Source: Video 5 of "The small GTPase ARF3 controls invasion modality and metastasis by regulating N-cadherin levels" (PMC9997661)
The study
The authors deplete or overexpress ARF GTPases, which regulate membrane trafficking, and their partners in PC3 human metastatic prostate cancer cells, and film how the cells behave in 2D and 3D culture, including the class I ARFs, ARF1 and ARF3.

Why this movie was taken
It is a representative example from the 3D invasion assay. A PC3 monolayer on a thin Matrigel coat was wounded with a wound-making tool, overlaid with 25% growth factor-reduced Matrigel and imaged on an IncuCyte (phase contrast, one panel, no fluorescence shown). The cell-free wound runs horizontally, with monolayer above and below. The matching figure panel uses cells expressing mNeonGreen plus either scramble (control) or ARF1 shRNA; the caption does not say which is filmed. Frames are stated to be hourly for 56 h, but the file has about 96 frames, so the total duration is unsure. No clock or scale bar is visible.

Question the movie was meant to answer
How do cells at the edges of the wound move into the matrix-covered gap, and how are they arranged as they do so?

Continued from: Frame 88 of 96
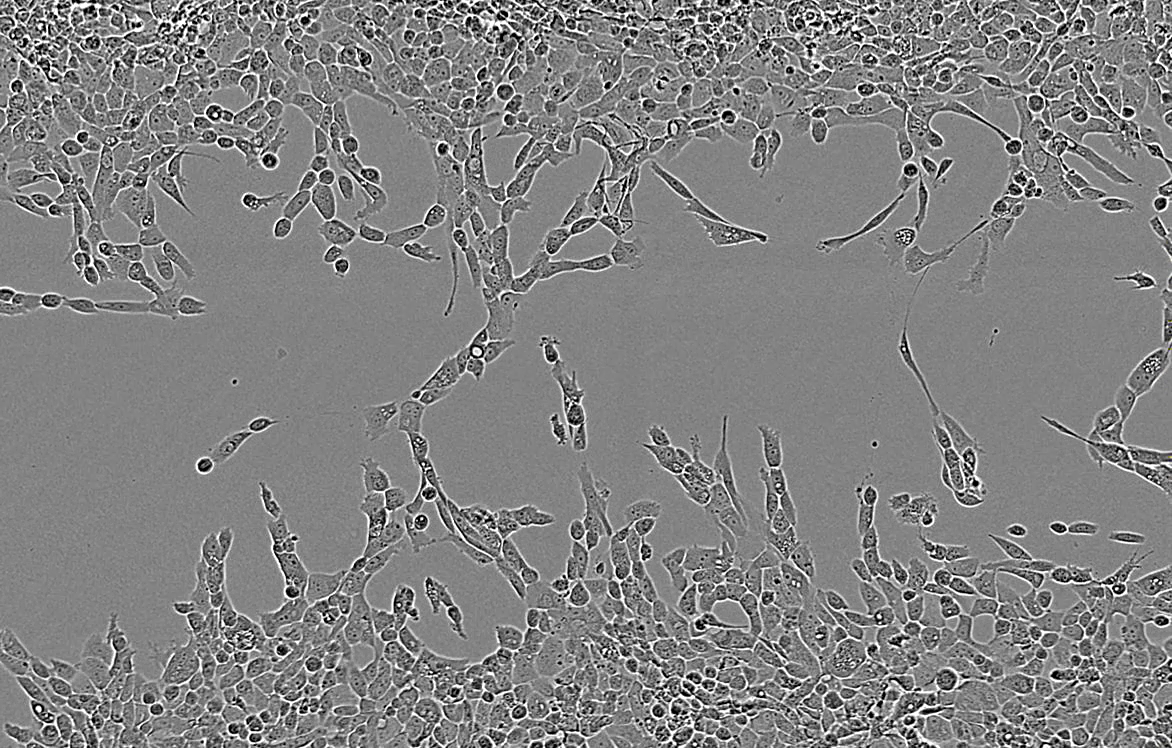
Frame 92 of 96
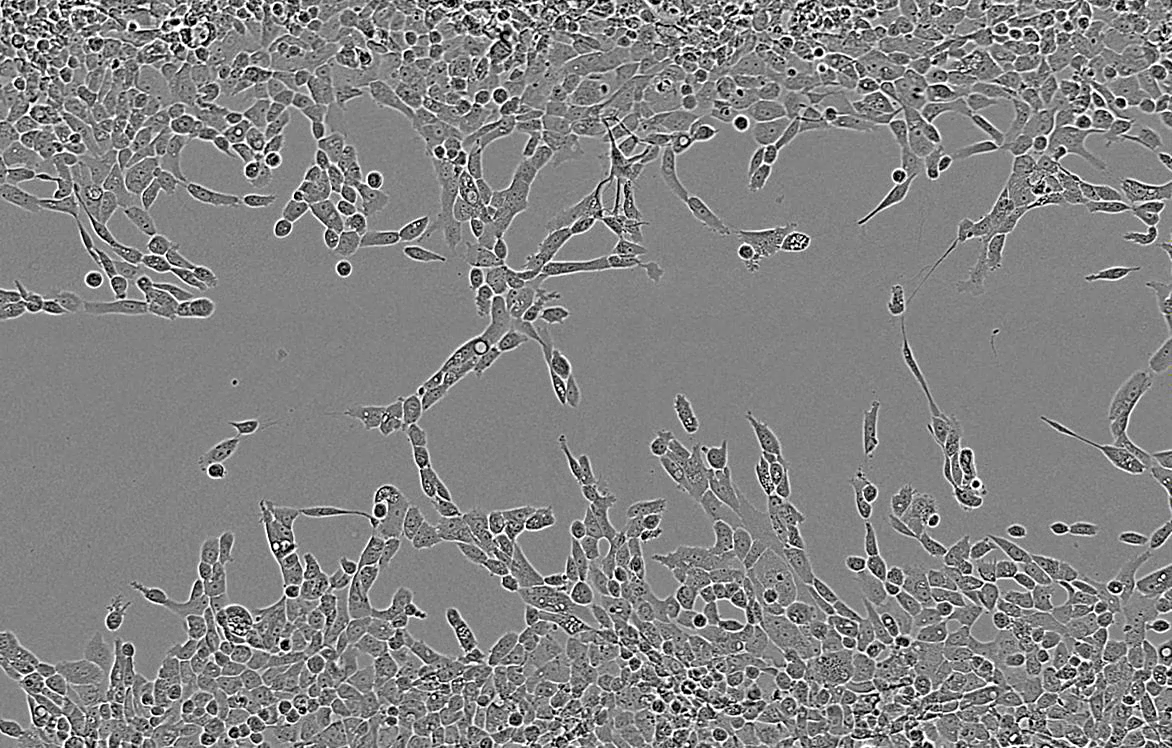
The bridge fails outright and is then rebuilt, so changing partners only postponed its rupture. The right-hand link is still joined in frame 89 but parts in frame 90; lower-margin cells then stretch upward, and by frame 92 a narrow file reconnects to the trunk's front group.

The unit that broke off the tall lower strand lengthens and almost forms a second bridge in frame 89. It splits in frame 90: one part hangs from the trunk and shortens, while the other rejoins the lower strand. Detached cells can therefore be shared between margins, the split probably following the weakest junction.

A lower strand's tip cell comes loose, turns sideways and links two neighbouring strands by frame 92. Elsewhere two other tip cells break free ahead of theirs. Near the upper margin, a vacuolated cell probably leaves the sideways group, crosses open matrix and joins another outgrowth. Farther along, a cell body now sits partway along the curved process, which has straightened, consistent with tension.

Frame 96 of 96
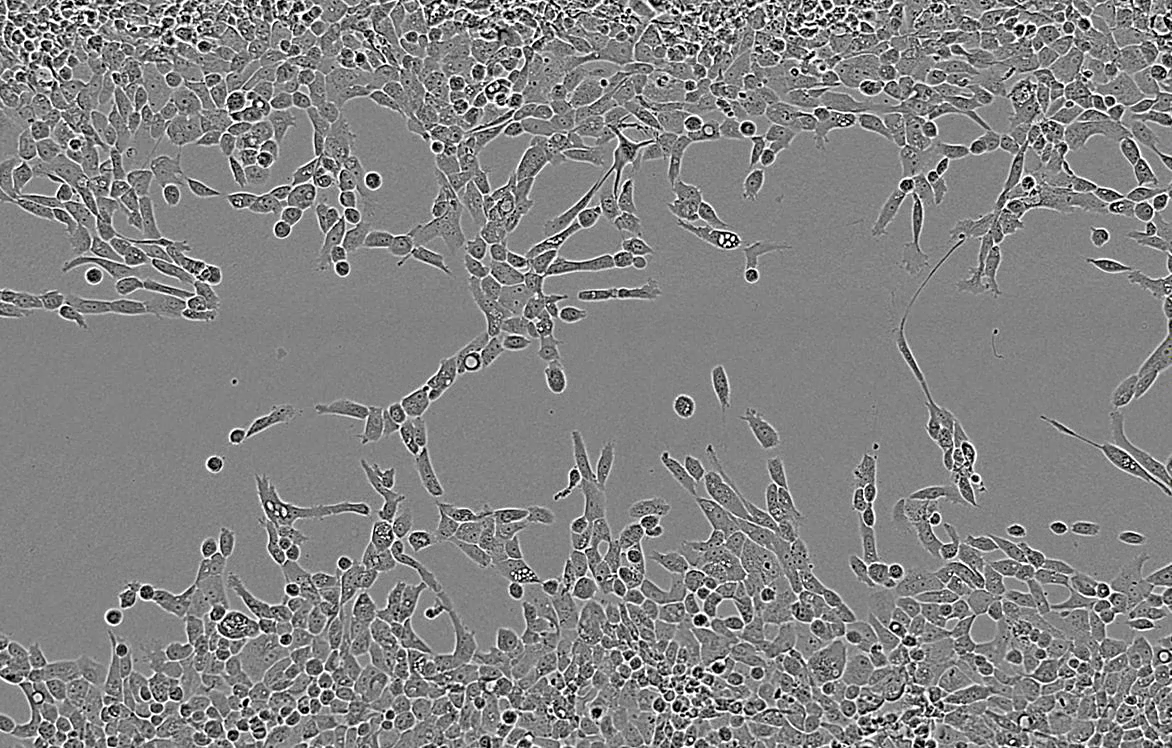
One bridge across the wound is lost as another comes into contact farther along. The central trans-wound file stays joined through frame 95, then parts at its lower-margin end by frame 96, probably where pull from both ends exceeded the junction. A second link nearly forms as a lower tip cell stretches toward the unit hanging from the trunk. That cell shortens by frame 95 and a neighbour becomes foremost, while the hanging unit thins to a thread before cells refill its neck.

Farther along, the file to the stray cluster breaks by frame 93: the partway cell body is gone, the process curves again, consistent with released tension, and it rejoins the cluster only by frame 96. Meanwhile a flattened stray below the cluster has been joined by lower-margin cells, and by frame 96 a broad, thin cell edge of that outgrowth appears to touch the cluster. The upper strand, thin process, cluster and lower outgrowth may therefore now form a continuous chain, though phase contrast cannot show whether the last contact is adhesive. The sideways link between two lower strands proved temporary.

The trunk sheds a two-cell file, and lower strands have single cells ahead of them. Roughly 30% of the field is still open, against nearly 80% at the start. Over the movie, PC3 cells invade mainly as branching, leader-headed strands whose members repeatedly detach, follow trails and rejoin. The background's control-versus-ARF1 ambiguity prevents assigning this plasticity to ARF1.

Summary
Facing PC3 monolayers invade a Matrigel-covered wound by repeatedly building and breaking multicellular strands. Actin-driven protrusions and integrin grip probably pull leaders forward, while cell-cell adhesions keep followers attached; phase contrast shows neither directly. In other work PC3 cells join through N-cadherin but lack α-catenin, which strengthens those contacts (PMC3554680), a plausible reason for files that both hold and break.

At frame 1 the margins are ragged and mostly rounded, with strays already in the gap. By frame 13 edge cells have flattened and sent out processes, and by frame 25 leader-headed strands form. From frames 37 to 52 strands advance, withdraw, shed cells and take them back, while most of each sheet gains little ground. From frames 57 to 70 strands fuse and capture cells, making a branching network. Cells first join the margins around frames 75–76, and these central bridges fail and re-form until the last parts at frame 96, when a second chain farther along appears to come into contact. The large open area falls from about 78% of the field at frame 1 to 61% at frame 49, 50% at frame 64 and 30% at frame 96, so closing is steady but incomplete.

Frame numbers are safer than hours: 96 hourly frames do not fit the stated 56 h.

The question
The movie answers this partly. Descriptively it is clear: edge cells enter mainly as narrow, branching strands with elongated leaders and followers in file (frames 25–52), fed by fusion and capture (54, 57–70). Single cells and small groups also travel, but many rejoin, so the modes interconvert (52, 57, 79–84). Some isolated cells began as strays, so they cannot all be counted as invaders (1, 13), while some later round cells came from strands or margins (30, 48). A companion movie from the same study, described as sheet-like invasion, shows the contrast: its margins advance mostly as broad sheets and leave about 18% of the field open after 60 frames, against 54% here. It may differ in treatment, so it is a comparison of arrangement, not a control.

How cells move is less certain, since adhesion, force and matrix degradation are not visible. One unlabelled field, control or ARF1-depleted, cannot show what ARF1 does to this arrangement.

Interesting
1. Cells reuse paths. Strands re-extend along old lines (frame 49), and cells follow trails (68, 82, 84). Leaders may leave matrix tunnels or adhesive residues. I am fairly sure of the reuse, unsure of the cause. Test: labelled Matrigel, protease inhibitors, and laser-cut tracks versus intact gel.

2. Strands may fail where tension exceeds junction strength. Links thin before parting (frames 76, 88), and a curved process straightens under apparent load, then curves again after rupture (92–93). I am sure of the breakage, moderately confident of tension. Test: laser ablation with recoil measurement, myosin inhibition, cadherin imaging, and α-catenin re-expression.

3. Contact can wake a passive cell. A stray that stayed round beside the central strand's path from frame 1 became its elongated tip cell in frames 54–57. I am fairly sure of the identity, unsure whether contact caused the change. Test: place round cells beside strands in two colours, with cadherin blocked or not.

4. Some strand cells carry large vacuoles while staying in or moving through strands (frames 25, 82, 85, 96). These could be macropinosomes, swollen endolysosomes or engulfed neighbours. I am fairly sure they are vacuoles, unsure of their identity. Test: dextran uptake, LAMP1 labelling, and mixed two-colour cells, comparing control with ARF1 depletion.

